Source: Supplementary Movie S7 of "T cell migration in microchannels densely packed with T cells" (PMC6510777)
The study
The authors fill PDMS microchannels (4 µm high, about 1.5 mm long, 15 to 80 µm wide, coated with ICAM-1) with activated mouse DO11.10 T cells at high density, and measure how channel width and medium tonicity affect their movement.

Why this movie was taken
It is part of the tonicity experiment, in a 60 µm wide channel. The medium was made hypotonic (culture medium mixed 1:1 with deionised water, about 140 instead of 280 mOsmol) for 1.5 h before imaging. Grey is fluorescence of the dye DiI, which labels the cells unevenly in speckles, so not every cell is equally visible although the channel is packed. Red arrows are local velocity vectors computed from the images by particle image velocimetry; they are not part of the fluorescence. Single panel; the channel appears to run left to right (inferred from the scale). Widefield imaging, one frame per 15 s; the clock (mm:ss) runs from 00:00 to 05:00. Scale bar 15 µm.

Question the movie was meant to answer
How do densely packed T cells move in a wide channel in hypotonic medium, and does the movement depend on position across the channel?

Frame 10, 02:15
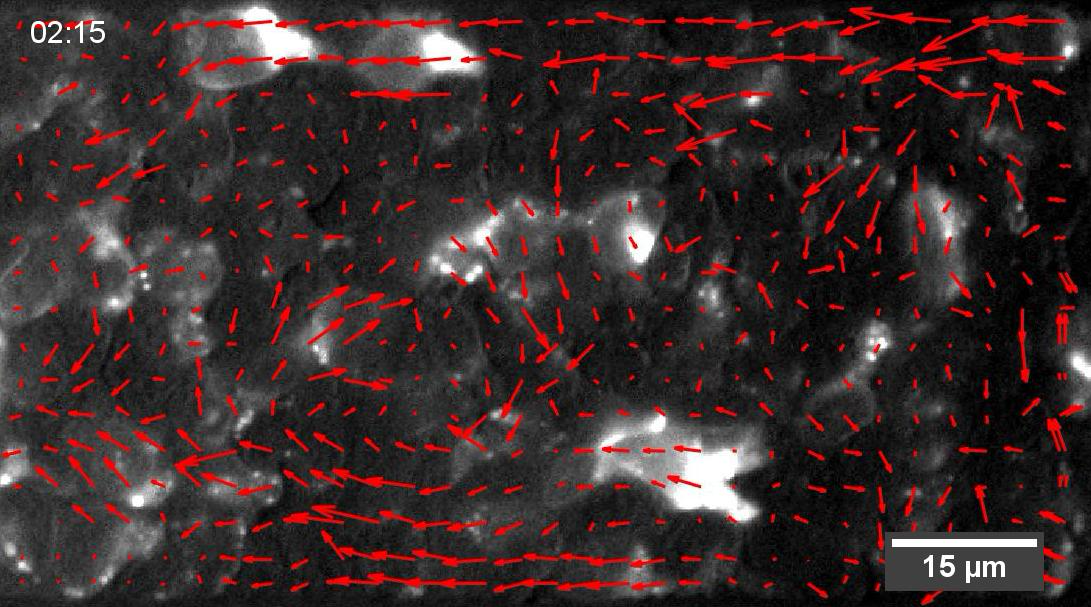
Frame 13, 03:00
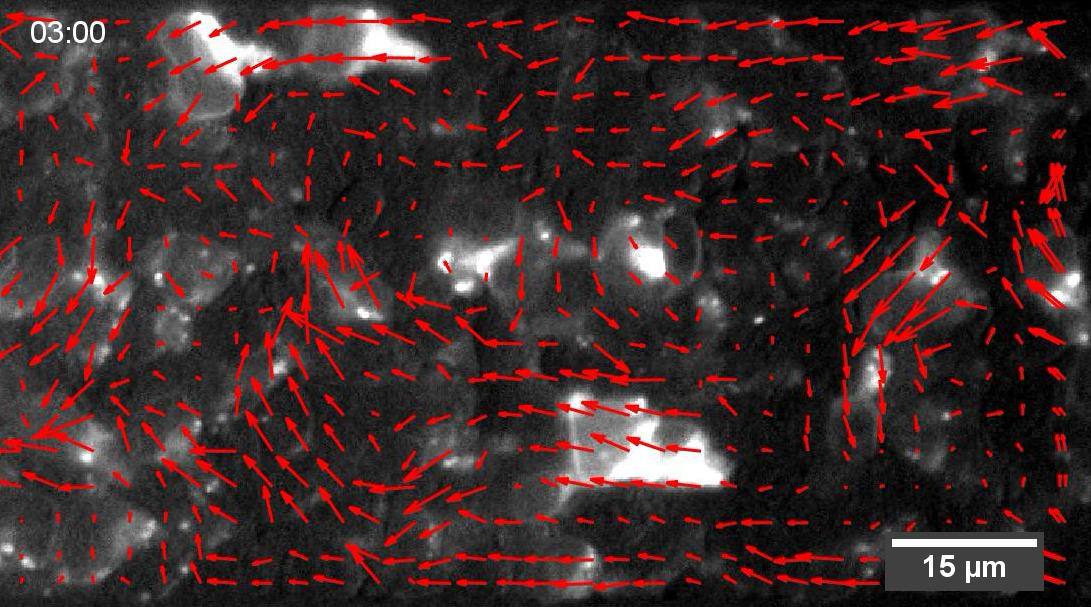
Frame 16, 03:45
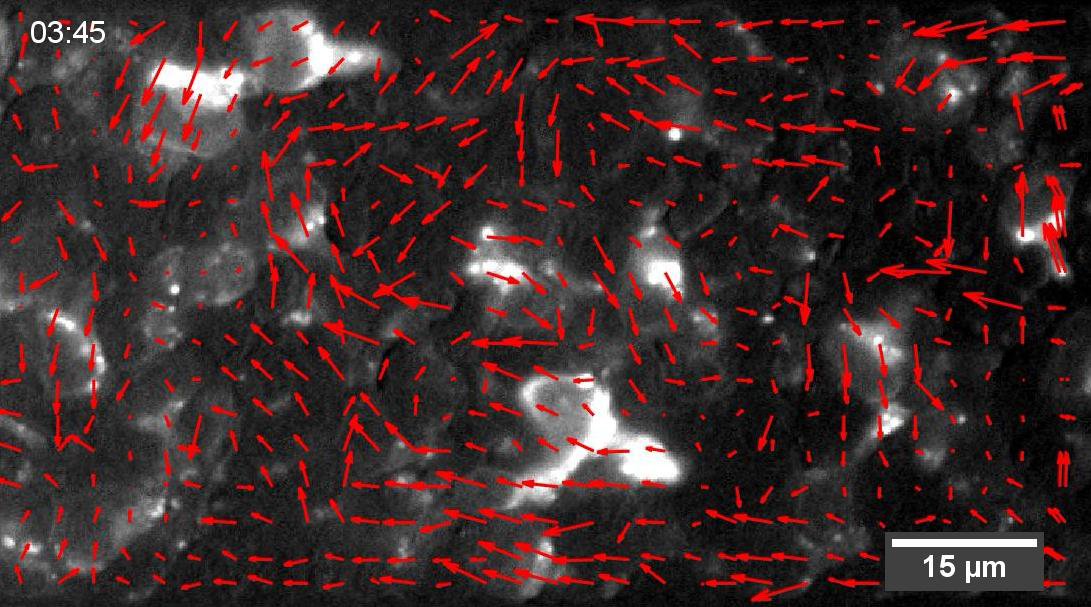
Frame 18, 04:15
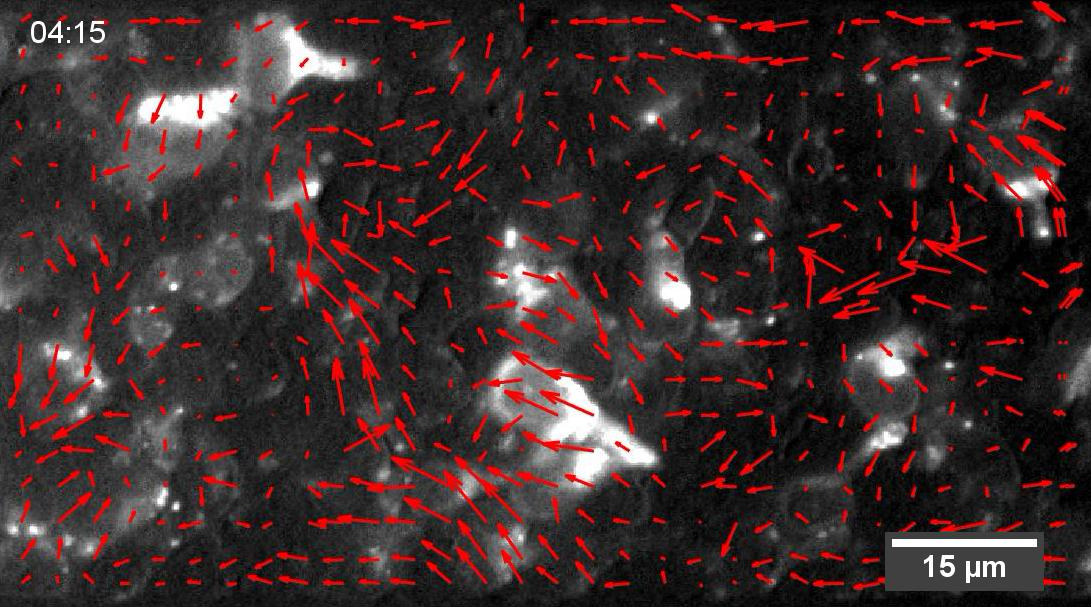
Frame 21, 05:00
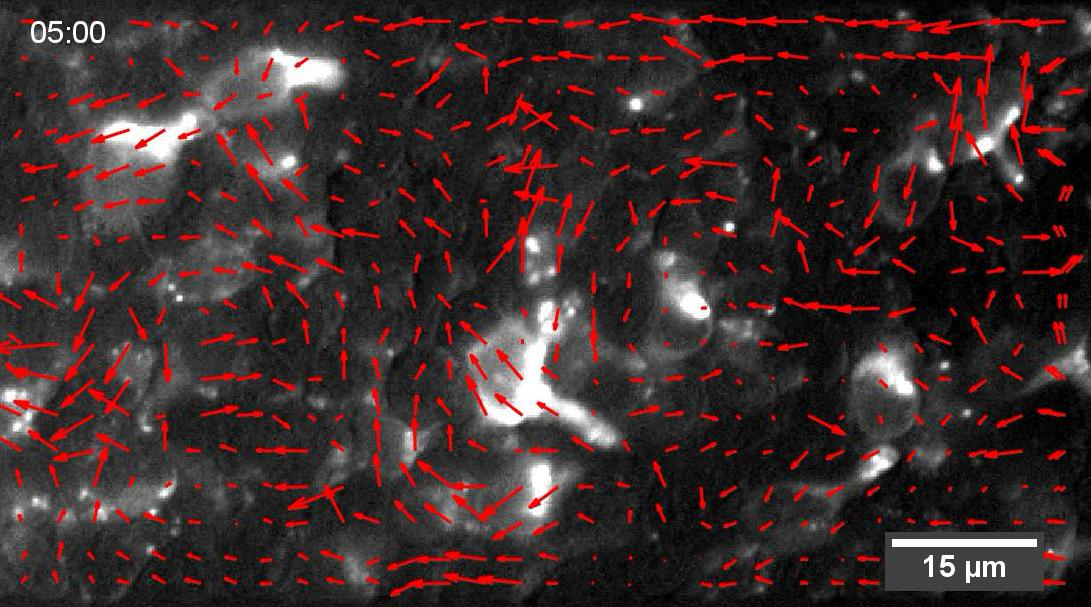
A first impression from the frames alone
The fastest labelled cell crosses the channel instead of following it. Seen: a bright T cell at the field edge moves almost straight across the mixed centre toward the opposite wall. It covers about 20 µm from frame 12 to frame 20, near 10 µm/min. If the bright object at the edge in frames 8-11 is the same cell, it covers about 30 µm, half the channel width. This is about twice the wall-stream speed. It slows and changes shape on reaching the wall stream. Inference: a mean velocity along the channel near zero in the centre hides effective transverse transport, so the two wall streams may exchange cells through fast crossings. Crowding alone therefore does not set the speed limit. The notes describe only a short late segment of this path.

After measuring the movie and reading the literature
One fast T cell crosses the channel centre
One labelled T cell does move about 32 µm across a packed channel at about 10 µm per minute, but other cells, including some running along the walls, briefly go as fast, and the paper already plots that cells in the channel centre head in all directions without being slower.

The exchange claim comes first, because it fails. In this movie none of 283 tracks lasting at least 1.5 min goes from one wall lane to the other, none of 70 starting near a wall ends deep in the centre, and none of 115 starting in the centre ends near a wall. The same tracker does find 13 tracks spanning at least 20 µm across, so it can see long crossings. Tracks are short (median 2.75 min) and overlap, so slow exchange is untested rather than excluded.

What is seen is one cell. With the red arrows removed, its bright rear can be followed in every frame from 8 to 21 without a jump above 4.8 µm, so the first reader's cautious link to the edge signal was right. It covers 32 µm between frames 8 and 20 at about 10 µm/min on an almost straight path, and is the top 2-min track of 179.

It is not unusual over shorter times. Fifteen groups of tracks reach 9 µm/min over one minute; seven are near a wall, and this cell ranks 13th by its unclipped value. One top-wall cell ran 9 to 11 µm/min for over a minute. 'Twice the wall speed' compares one extreme cell with the wall median of 5.6. Nor does it clearly slow: it is still 14 µm from the edge at the end.

In this movie's centre, headings are close to random (mean |cosine| 0.59; random 0.64), and cells going across and along have the same fast tail: 90th percentile 7.0 in both, 99th 9.9 and 9.7 µm/min. Against this, the transverse median is slightly higher (3.9 against 3.5) and the single highest 1-min value is another transverse track. In the isotonic and hypertonic movies transverse cells are slower than longitudinal ones, so I make no claim beyond S7; those movies do contain equal or longer transverse runs. My wall tracks are faster than centre tracks, while the paper's hypotonic mean is flat.

The paper carries the population result: random migration with local swirls, and in Fig. 6 a flat hypotonic speed and a central order parameter of 0.64. It averages speed magnitude, so transverse motion is not hidden. Isotonic cells in S2 reach 15 to 20 µm/min, so crowding alone does not set the speed; fast non-directional movement in packed lymph node is known.

Best reading, about 80%: a fast, persistent cell that happened to point across. Crawling is inferred from its polarised shape; carriage by a local swirl remains possible, since a neighbour moved the opposite way beside it. Supplementary Figs S2 and S5 could not be seen.

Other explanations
1. Carried by local swirl or shear (about 14%, may add to the above). For: neighbour moving the opposite way, paper's 'local swirls'. Against: polarised shape, nearly straight path for over 3 min. Not separable without knowing what unlabelled neighbours do.
2. A distinct fast transverse class that exchanges wall streams (about 4%). For: the slightly higher transverse median and the 2-min maximum. Against: 0 of 283 S7 tracks go wall to wall, 0 of 70 starting within 10 µm of a wall end more than 20 µm from both walls, 0 of 115 starting in the centre end near a wall. The tracker does find large crossings (71 tracks cross the midline, 13 span at least 20 µm across), so it is not blind, but tracks last a median 2.75 min, too short to exclude slow exchange.
3. Several cells or arrow artefact (about 1%): excluded by the stepwise track with arrows removed.
4. Stage drift or bulk convection (about 1%): neighbours move oppositely at the same time.

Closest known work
Nearest: PMC6510777 (source, opened): same cells, channel and condition; plots position-dependent speed, heading order and vorticity. Left over: only one individual run and its speed.
PMC4865483 (opened in passages): review, T cells move non-directionally at over 10 µm/min on average in densely packed lymph node; in tissue, not channels or hypotonic medium.
PMC4334969 (opened in passages): lymph-node CD8 T cells as a near-paused and a persistent heterogeneous population; no channel.
PMC10672806 (opened in passages): faster T cells turn less in lymph node, villi and influenza-infected lung, with a sampling caveat; no walls.
PMC7075903 (abstract only): persistent uncoordinated motility suffices for swirl-like correlations in dense epithelial sheets.

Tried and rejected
Several cells in succession (rejected). Transverse cells as a faster class (rejected for S7). Slowing on arrival (not seen). Wall-to-wall exchange (none: S7 0 of 283, S2 0 of 302, S9 0 of 513 tracks). Correction: my first exclusion of the crosser also removed a different fast transverse track, the 12.9 µm/min one, which favoured my reading; a check excludes by position and the result stands. A check printed nothing; its saved tracks were read in a check. Tracks overlap, so no p values. Search for exchange between wall lanes: no relevant hit.

